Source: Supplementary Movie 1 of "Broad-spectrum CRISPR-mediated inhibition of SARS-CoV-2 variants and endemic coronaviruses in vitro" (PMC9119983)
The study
The authors deliver the RNA-cutting enzyme Cas13d with guide RNAs (crRNAs) against coronavirus RNA into cultured cells, and test what this does to virus replication and to the survival of infected cells.

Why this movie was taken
It is the no-virus condition in a set of four Incucyte live-imaging movies of MRC-5 cells (human lung fibroblasts); the other three are infected with the common-cold coronavirus HCoV-229E, two of them with Cas13d and a crRNA. Single panel: brightfield (grey) with fluorescence overlaid. Green is Cytotox Green Dye, which marks dead cells. Red marks mCherry-Cas13d cells in other movies of the set; no red marker is listed for this one, so the source of the small orange patch in the last frame is unsure. Printed clock 0 d to 5 d; the methods give one scan every 3 h, but the frame count suggests about 2 h. Scale bar 400 µm; field 0.80 x 0.65 mm.

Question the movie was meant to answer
Without virus, how do the number, shape and arrangement of the cells and the dead-cell signal behave over five days?

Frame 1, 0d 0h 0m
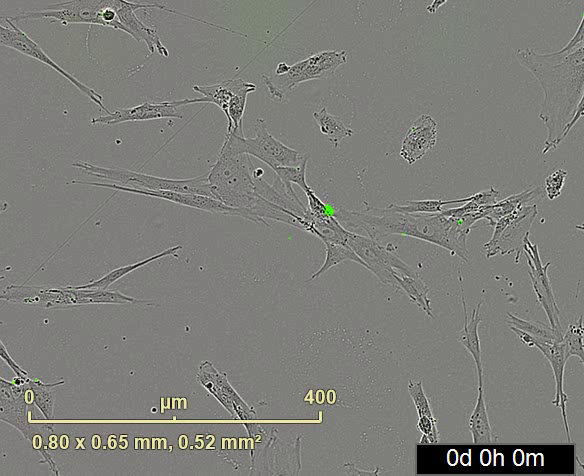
MRC-5 cells are lung fibroblasts that pull themselves over a surface by anchoring actin bundles at focal adhesions, extending a leading edge and retracting the tail. In culture, such cells normally divide until crowding slows them, then align side by side. Cytotox Green cannot cross an intact plasma membrane, so it lights up DNA only where a cell's membrane has failed. With no virus present, this culture shows what the fibroblasts do on their own, the baseline for judging death in the infected wells.

The culture starts sparse, with much of the substrate bare. Many fibroblasts are elongated and bipolar, and some touch in a loose central cluster, where broad, thin cells have visible nuclei, a sign of firm spreading. Others are short, granular and ragged-edged, so the population is uneven; these may be stressed or incompletely spread after plating or earlier handling, though one frame cannot tell. Dotted outlines on bare substrate are probably adhesion remnants left by cells that moved or detached. The dye marks one bright body in the cluster and a few specks, so membrane failure is rare, and most granular cells still exclude it. Whether they recover, divide or die is the question for the coming days.

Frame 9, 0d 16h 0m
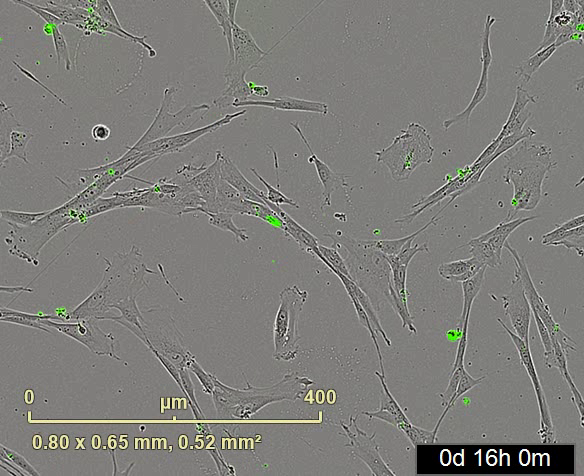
The fibroblasts are migrating, reshaping and already dividing, so the population is becoming more crowded rather than collapsing. Above the granular cell, a spread cell at 2 h is replaced at 4 h by a dye-negative dumbbell of two touching round lobes. By 6 h the site holds a two-lobed, mirror-image body with ruffled ends, probably two daughters respreading along one axis, though they cannot be told from neighbours by 8 h. That body has the same granular, ragged look as the short cells at the start, so this texture can mark respreading rather than damage. Other round, unlabelled cells, such as the one now at upper left, could be mitotic or loosely attached.

The central cluster repeatedly loosens and re-forms within hours, and by 16 h many cells lie end to end or side by side in slender strands, probably through actin-driven crawling along neighbours. The isolated granular cell right of the cluster has stayed in place and spread wider, which favours recovery.

Dye-positive spots have multiplied, but mostly as small puncta on cells that remain spread. These are probably dead-cell debris stuck to or engulfed by living fibroblasts, although dye trapped in lysosomes could look similar. The larger labelled body shifts with the strand, and a few rounded ones suggest sporadic background death.

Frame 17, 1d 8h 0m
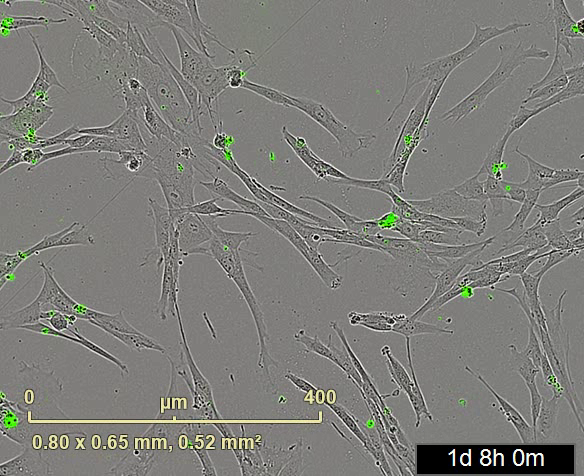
The fibroblasts are now probably proliferating as well as migrating. Around the one-day mark, several dye-negative cells are rounded and refractile, some as touching pairs, and within two hours spread cells occupy the site of one such pair above the central band. That fits mitotic rounding, cytokinesis and respreading better than death, and adds to the probable division seen in the first hours. Here cells move too far between scans to follow a mother into two daughters, and immigration may still add cells.

The scattered strands have merged into a band of largely parallel cells, with a denser sheet at upper left. Collisions probably bias crawling along neighbours, while substantial bare substrate still leaves room to grow.

Membrane failure remains local: a new dye-positive body lodges in the central band by 1 d 6 h, while the older one on the right shifts back and forth with its strand. These are probably corpses dragged by living cells, whose neighbours stay spread and motile.

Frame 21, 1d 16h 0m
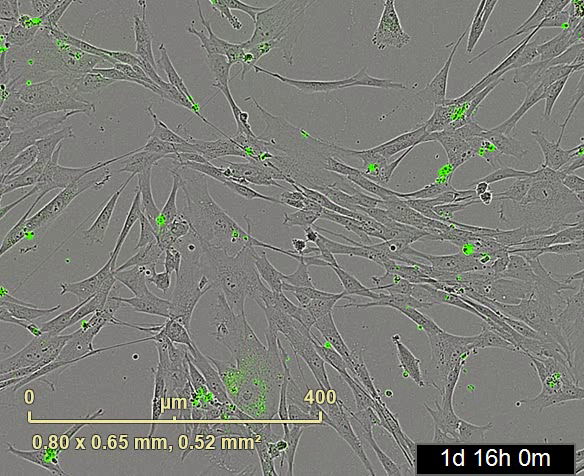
The fibroblasts are turning separate strands into a connected, partly aligned sheet. Over eight hours the band right of centre broadens into many parallel cells, and spread cells fill much of the bare substrate beneath it, probably through division plus migration into free space. A round, dye-negative cell on the upper strand at 1 d 12 h has given way to spread cells by 14 h, and a touching round pair sits nearby at 16 h. This fits continuing mitosis, though no division is followed through.

A very broad cell at bottom centre carries fine dye-positive puncta around an apparently unlabelled nucleus while staying spread. That favours material in endosomes or lysosomes, or autofluorescence, over membrane rupture. The elongated cell above the band likewise keeps its punctate cluster as it moves.

Larger dye-positive bodies travel with living strands, so signal does not equal new deaths. The short granular cell at lower right neither spreads nor takes up dye, so recovery is not universal.

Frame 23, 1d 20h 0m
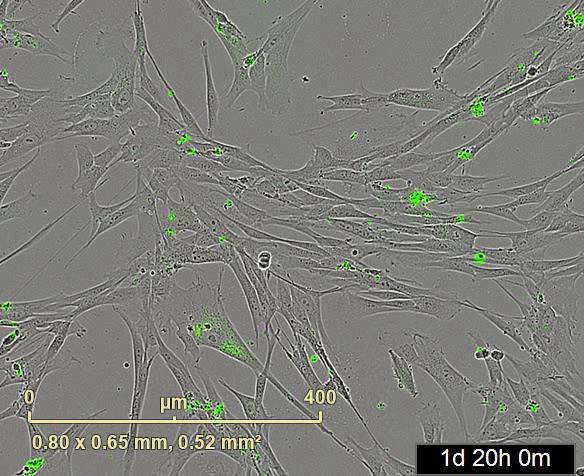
The fibroblasts are dividing and crawling while staying viable. Round, refractile, dye-negative cells appear at several places in the centre by 18 h, some as touching pairs. Most have given way to spread cells by 20 h, when new pairs sit in the centre and at lower right. The earlier pair on the right-hand strand was gone by 18 h, with spread cells in its place. This turnover within a scan or two fits asynchronous mitosis, though mothers and daughters still cannot be traced.

The broad punctate cell rounds its outline slightly, then moves up and left by 20 h and becomes tapered, with puncta on both sides of an unlabelled nucleus. Polarised migration argues strongly against membrane rupture, so vesicular material or autofluorescence remains likelier.

A granular cell at the top probably joins the strand below, lengthening without becoming brightly labelled. The band is more parallel, and its labelled bodies mostly shift with their neighbours, so death has not visibly spread.

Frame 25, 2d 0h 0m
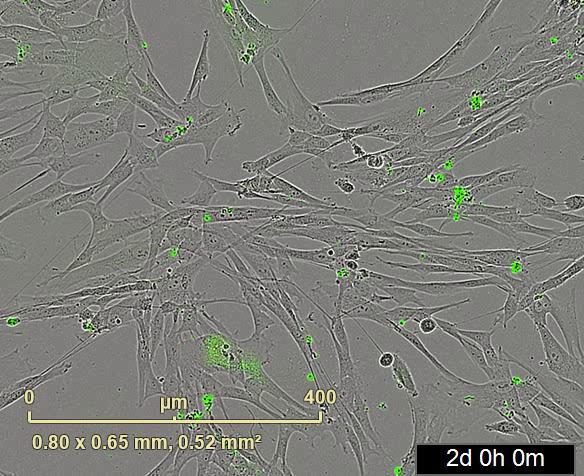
The fibroblasts continue to cycle between spreading and rounding, with no visible wave of membrane failure. By 22 h, smooth round cells sit left of the central band, one tethered by a thin process, and at its right; by 2 d the left site holds spread cells, while two new dye-negative round cells have appeared at lower right. One trails a long thread, probably a retraction fibre, the adhesive tether that typically remains when a mitotic cell rounds up and guides respreading. A few granular, irregular round cells in the band are less certain; they could be blebbing, as in late division or early death, but are not broadly labelled.

The punctate cell narrows into a spindle at 22 h, then broadens again, keeping its puncta around an unlabelled nucleus. Such reversible shape change requires a working cytoskeleton.

The band stays aligned but loosens into separate cells at right, carrying its larger labelled bodies along. The short granular cell at lower right remains spread no further and unlabelled.

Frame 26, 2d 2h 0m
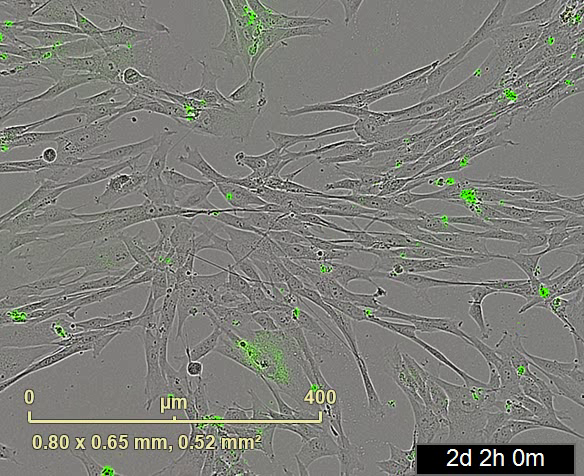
The fibroblasts are still cycling between rounding and respreading, and this interval clarifies the doubtful cells. Both round cells at lower right are gone, including the tethered one, with spread cells nearby. The granular, irregular round cells in the band have also mostly given way to spread, dye-negative cells, which favours late division over early death. New smooth, round, unlabelled cells appear at upper left and beside the punctate cell, so probable mitoses remain scattered and asynchronous.

The punctate cell crawls about 50 µm toward the central strands and flattens, helping fill the gap there, its puncta still flanking an unlabelled nucleus. Fainter fine puncta also mark a broad cell at left and the top cluster. Large, flat, granular cells could be ageing, since MRC-5 cells become senescent with passage [PMC4538583] and lipofuscin autofluoresces, but this is a guess.

Larger dye-positive bodies shift with their strands, without spreading death. The short granular cell at lower right probably persists: at its site a granular cell now lies broader against its neighbours, with only faint specks of dye-channel signal. Having stayed compact for almost a day, it seems to be spreading late rather than dying.

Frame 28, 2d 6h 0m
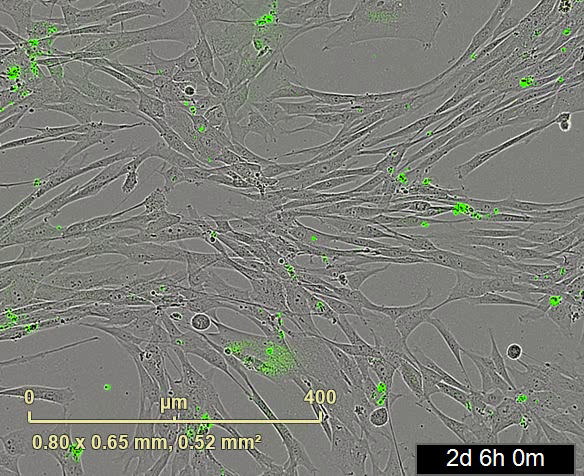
The fibroblasts keep dividing while pulling their sheet into tighter cables. The round cell beside the punctate cell is gone by 4 h, when a touching, dye-negative pair sits below that cell and another appears in the central band. Both pairs give way to spread cells by 6 h, while new round cells appear left of the punctate cell and at lower right. This again fits asynchronous mitosis.

Right of centre, cells withdraw from a patch by 4 h, and by 6 h its remaining borders are smooth and concave. Such arcs typically form where actomyosin tension pulls between adhesion sites. Above, spread cells fill the gap between the upper-left sheet and the upper-right band.

Another very broad, finely punctate cell enters at the top by 6 h, separate from the punctate cluster already there, direct evidence of immigration. The first punctate cell stays spread and tapers to one side. Several such cells make the pattern likelier a trait of large, flat, possibly ageing cells than of dying ones. Larger dye-positive bodies mostly travel with their neighbours, with no wave of death.

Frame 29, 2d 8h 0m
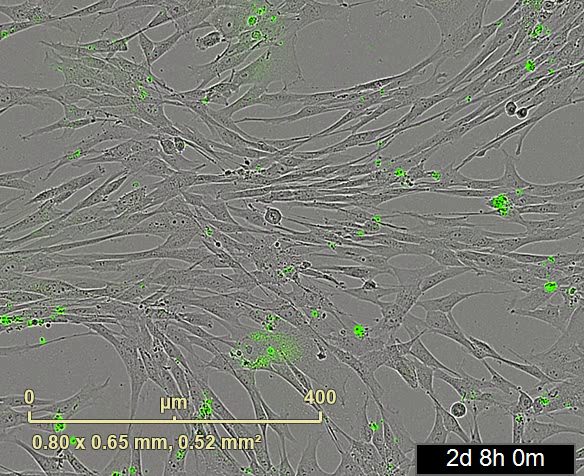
The fibroblasts keep dividing and remodelling their network by pulling and crawling. All three smooth round cells of the last scan are gone from their sites: those beside and below the large punctate cell, and the one at lower right, where spindle-shaped cells now bridge the bare patch. New round or paired dye-negative cells appear in the central band, the upper-left sheet and at lower right. This again fits asynchronous mitosis, though a darker pair on the upper-right strand could instead be shifted debris.

The concave-edged gap right of centre shrinks as its bordering cells move in, so such openings are temporary balances of tension and spreading.

The largest dye-positive clump appears about 50 µm farther along the right-hand band and more compact, probably dragged and gathered by living neighbours. A bright body right of the first punctate cell may be newly dead or simply displaced. The broad punctate cell that entered at the top two hours ago has withdrawn, so its entry was a brief excursion; the punctate cluster beside it stays spread.

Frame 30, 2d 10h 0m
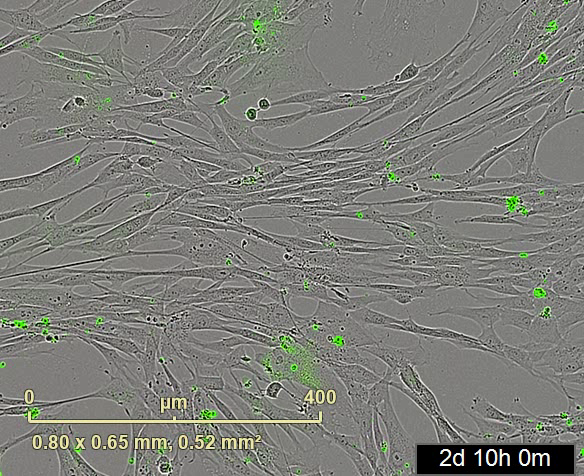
The fibroblasts keep dividing, and tension is reopening parts of their network. The smooth round cells in the central band and at lower right are gone; spread cells cover the first site, but the second lies in a widened bare gap where bridging cells have withdrawn into a thick strand. The bridge seen at 8 h was therefore temporary, and that round cell's fate is unclear. A new dye-negative round cell sits below the large punctate cell, tethered by a process, and a dye-negative pair appears in the upper-left sheet, both fitting mitosis. Another small, round pair above the central band carries faint dye, so dying cells or drifting debris are also possible.

The punctate cell shifts rightward and extends to one side, its nucleus still unlabelled, while a compact bright body moves with it. The bright clump to its right persists in a slightly different place, with intact neighbours. The punctate cell of the top cluster stays broadly spread. To its right, where the punctate visitor was, a very thin, flat cell now extends down without clear puncta, so whether the same cell has returned is unknown.

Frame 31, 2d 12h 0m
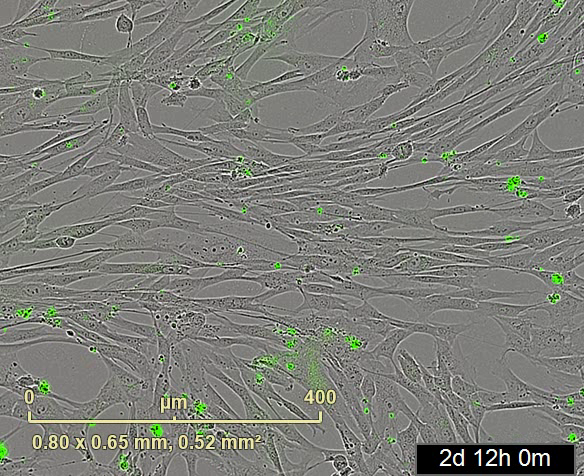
The fibroblasts keep dividing and redistributing tension, and their network is again closing gaps. The tethered round cell below the large punctate cell has given way to spread cells, supporting mitosis over detachment. Other round cells now stand at upper left on a thin process, at left, at the right edge and in the upper right-hand band. The last is large and carries only a few internal dye specks; it is probably a mitotic cell with vesicular puncta, though early membrane failure is possible.

At lower right, the thick strand has opened into spread cells that cover much of the bare gap, so that withdrawal also reversed within hours. Farther up, parallel cells pull apart into lens-shaped openings, which suggests tension along their shared axis.

Both punctate cells narrow and elongate, consistent with active contractility. The faintly labelled round pair has left its site; granular clumps nearby could be its remains, but its fate is unclear. The large dye-positive bodies on the right shift with the strands, without spreading death.

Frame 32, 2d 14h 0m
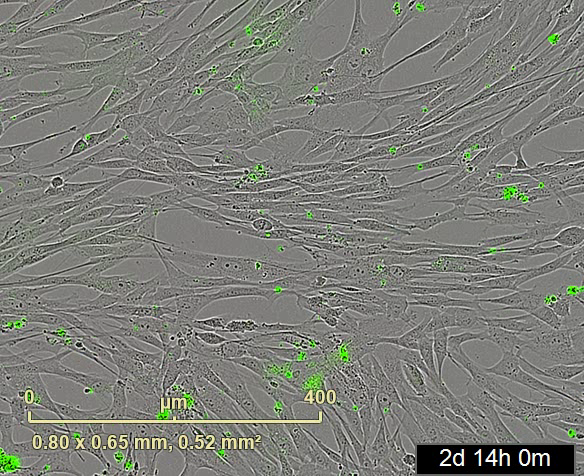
The fibroblasts keep crawling, and their tension now opens bare patches faster than they fill around the centre of the sheet. Neighbours withdraw above a broad, flat cell that stays spread with clear nucleoli, while below it a second gap opens with a smooth, scalloped edge, as expected where actomyosin tension pulls between adhesion points. Along its lower border, several granular cells are short and thick but dye-negative, which suggests contraction, or possibly early stress, with membranes still intact.

All four round cells named at 12 h have left their sites. The one with internal specks has given way to spread cells, which favours mitosis over early membrane failure. A new round, dye-negative cell at left and an oval one in the central band are probable mitoses.

The lower punctate cell's streak of puncta gathers into a compact patch with an arm toward the neighbouring bright clump, probably vesicles redistributing as it changes shape. The top punctate cell stays spread. Dead-cell bodies mostly shift with the living strands, without a wave of death.

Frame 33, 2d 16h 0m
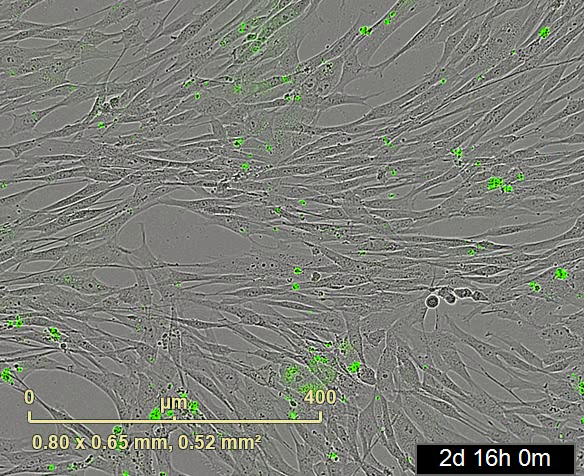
The fibroblasts reverse much of the last withdrawal. Spread cells now fill the lower central gap, and the short, thick, dye-negative cells along its border are no longer distinguishable from elongated neighbours, which favours reversible contraction over early stress. The upper gap persists behind a smooth, arched edge, and another opens at lower left, so tension is probably being shifted around the sheet rather than released.

Right of centre, where cells lay flat two hours ago, a chain of about four cells has rounded up, all dye-negative. The smoothest is a sphere still held by two thin processes, probably retraction fibres of a mitotic cell. Its angular, refractile neighbours could be late-dividing daughters, but several rounding together could also mean a strand lost its grip or early death with membranes intact.

The round cell at left and the oval one in the central band have given way to spread cells, as expected after mitosis. The lower punctate cell's compact patch spreads out again, which supports mobile vesicles. Larger dye-positive bodies mostly shift with their neighbours.

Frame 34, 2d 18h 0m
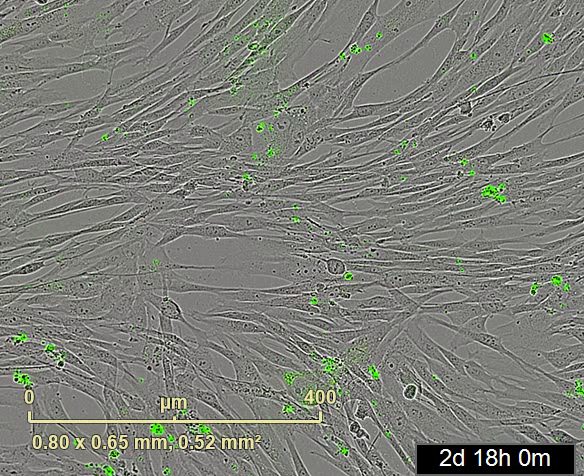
The fibroblasts have respread where the chain rounded up, and neighbours are reclaiming bare substrate. All four rounded cells right of centre are gone from their site, replaced by spread cells with no dye-positive body left behind; this favours late division or a brief loss of grip over death, although detachment of some cells is not excluded.

Other rounded, dye-negative cells now stand at lower right, in the central band and beside the left-hand gap, the last still attached by stretched processes. Smooth outlines make the first two probable mitoses. Irregular, granular clusters at upper right and bottom centre are less certain: they could be late-dividing daughters or blebbing, early-dying cells with intact membranes.

The upper gap narrows as an elongated cell moves down along its top edge and a thin sheet of cytoplasm extends in from the right, probably a lamella of the broad flat cell.

The lower punctate cell's puncta spread wider and look fainter, consistent with flattening and mobile vesicles. Larger dye-positive bodies mainly shift with their strands.

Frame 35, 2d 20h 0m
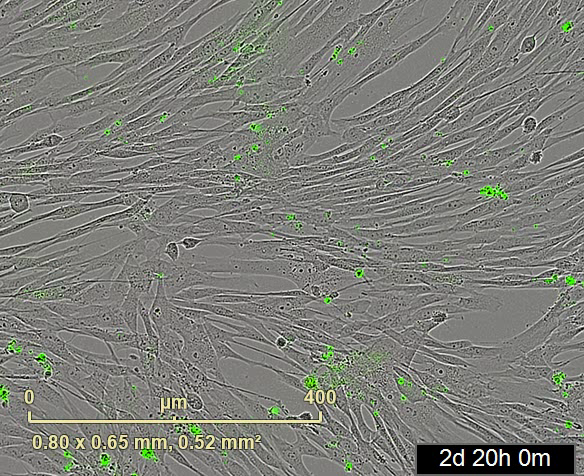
The fibroblasts keep dividing while tension reopens bare patches elsewhere in the sheet. The smooth round cells at lower right and in the central band, and the stretched one beside the left-hand gap, have given way to spread cells, again as expected after mitosis. Two compact, teardrop-shaped, dye-negative cells now lie side by side at the upper end of that gap. They are probably daughters beginning to respread, though their mother was not seen. New round cells stand at left and upper right. A granular one at upper right is ambiguous: blebbing, or a remnant of the irregular cluster seen earlier.

Thin cytoplasm has closed much of the central gap, but cells withdraw left of the lower punctate cell as its puncta shift right by some tens of micrometres, consistent with its retracting that edge. Another smooth-edged opening widens at right. The cells bordering both gaps remain elongated and exclude dye, which favours contraction over death. Labelled bodies are rearranged, without a spreading wave.

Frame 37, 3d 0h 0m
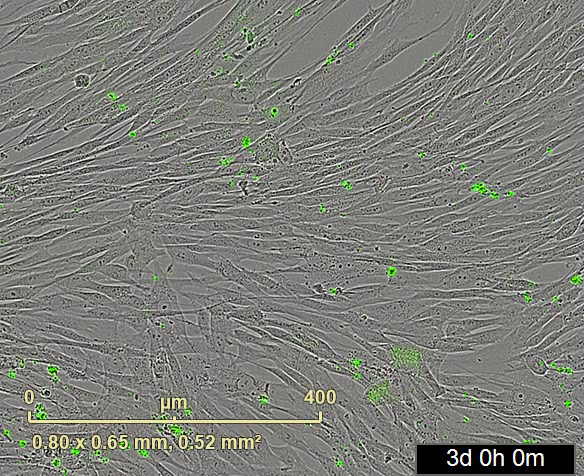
The fibroblasts are closing their sheet, and far fewer are caught in mitosis-like rounding. The paired teardrop cells have respread by 22 h, which strengthens the daughter reading. Dye-negative round cells scattered through the sheet at 22 h have mostly given way to spread cells by 3 d, when only a granular sphere at upper left and an oval cell at lower right stand out. Crowding may be slowing division, but one scan cannot show that.

The right-hand gap shrinks quickly by 22 h as elongated cells move in, and thin, smooth-edged cytoplasm then covers much of the rest. Tension instead opens a gap at the top, beside the top punctate cell, whose signal fades and leaves small, dark granular bodies nearby. It may have contracted or fragmented. A dye-positive ring appears below, possibly a new death, yet the bright dye-positive area of the field falls by about a quarter, so clearance or fading now outpaces new labelling.

The lower punctate cell's material separates into two compact patches about 60 µm apart, with granular material between. Vesicles gathering at opposite ends, division or fragmentation are all possible, so its viability is less certain.

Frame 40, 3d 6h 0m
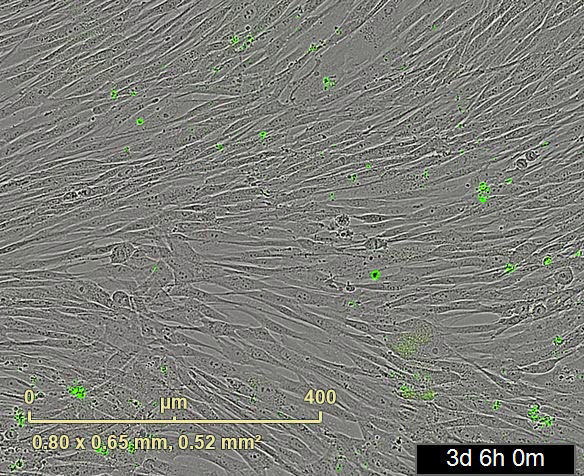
The fibroblasts are still dividing as their sheet nears confluence, so the dip in rounding at 3 d was a lull, not evidence that crowding had slowed division. Dye-negative round cells appear in the lower sheet by 2 h, then two close pairs right of centre at 4 h. Spread cells occupy the pairs' sites by 6 h, when other round cells stand at left and at right. In the centre, a lens-shaped cell has a dark bar across its long axis, probably the chromosomes of a metaphase plate, the clearest sign yet that the rounding is mitotic. Two granular, knobbly bodies beside it are less certain: blebbing daughters, or early-dying cells with intact membranes.

Elongated cells and thin cytoplasm cover most of the top gap between 2 and 6 h. The right-hand sheet parts into a smooth-edged lens at 2 h, then narrows to a slit, so tension still opens gaps but spreading is winning.

The two punctate patches stay separate. The upper one lies in a broad, spread cell beside an unlabelled nucleus, which favours a living cell; whether the lower patch belongs to a daughter is unclear. Bright dye-positive area drops by about half in these six hours, so dead-cell material is being lost faster than it forms.

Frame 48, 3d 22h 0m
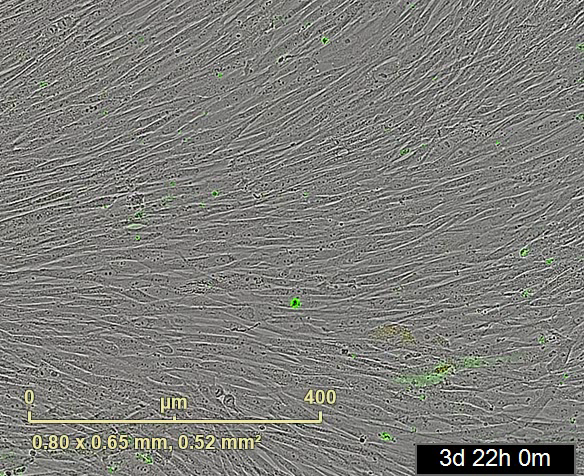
The fibroblasts have sealed their sheet and are packing into a near-continuous, aligned layer. A smooth-edged lens right of centre, thin at 10 h and wide at 12 h, is covered by 14 h, so spreading now outweighs tension almost everywhere. Rounding becomes sparse: a dye-negative sphere right of centre at 20 h and a pair at the lower edge at 22 h suggest that division has slowed but not stopped.

Dye-positive area falls about fourfold, probably through engulfment, DNA breakdown or detachment; fibroblasts can engulf apoptotic cells [PMC5712531]. The central ring, probably one corpse, stays bright, so the loss is not general dimming. It moves about 120 µm leftward by 14 h, then nearly stalls, while a refractile body beside its path hardly shifts; a single mobile cell probably carries it.

Three brief labellings in the upper right-centre from about 12 h, at left by 22 h and around the lower punctate patch at 22 h are probably isolated deaths; at the last, diffuse signal abruptly fills an elongated cell, though an overlying neighbour is possible. Both patches keep a steady emission outside the dye's channel while their dye-channel signal fades, so they probably mix dye-labelled debris with lipofuscin-like autofluorescence. The upper patch's cell stays spread with an unlabelled nucleus.

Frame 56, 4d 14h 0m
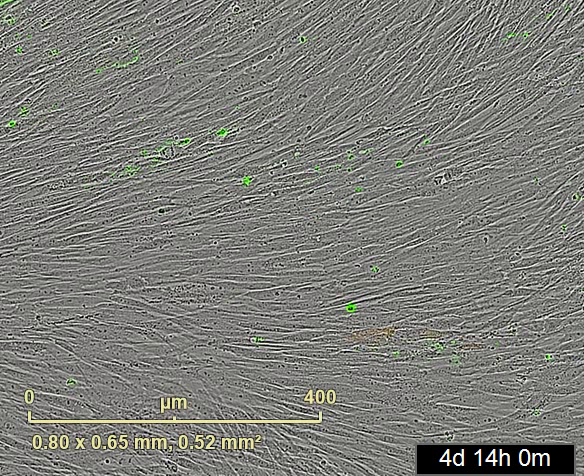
The fibroblasts remain a sealed, aligned layer in which single cells move, die and still divide. Their central dye-positive ring wavers within about 30 µm until 4 d 4 h, then travels about 75 µm rightward, mostly by 12 h, so the earlier stall was not full jamming. The upper punctate patch nearby does not follow it, which favours transport by one or a few cells over sliding of the whole layer.

A smooth, dye-negative round cell at right at 4 h is gone by 6 h. At 10 h a large round cell stands in the upper right-centre and a touching pair at left, both gone by 12 h. These fit continuing, though sparse, mitoses.

The diffuse signal around the lower punctate patch breaks up by 4 h, and scattered dye-positive granules follow. The patch's own puncta persist as a streak along the layer, with less dye-channel signal. This makes an overlying neighbour's death more plausible, though engulfment of the dead cell's lipofuscin-like material could look the same.

At upper left, a beaded strand carries only faint dye at 8 h, strong signal by 10 h and bright fragments from 12 h, suggesting fragmentation before membrane failure, as in apoptosis with secondary necrosis. Bright dye-positive area roughly doubles from its low, but the layer stays intact.

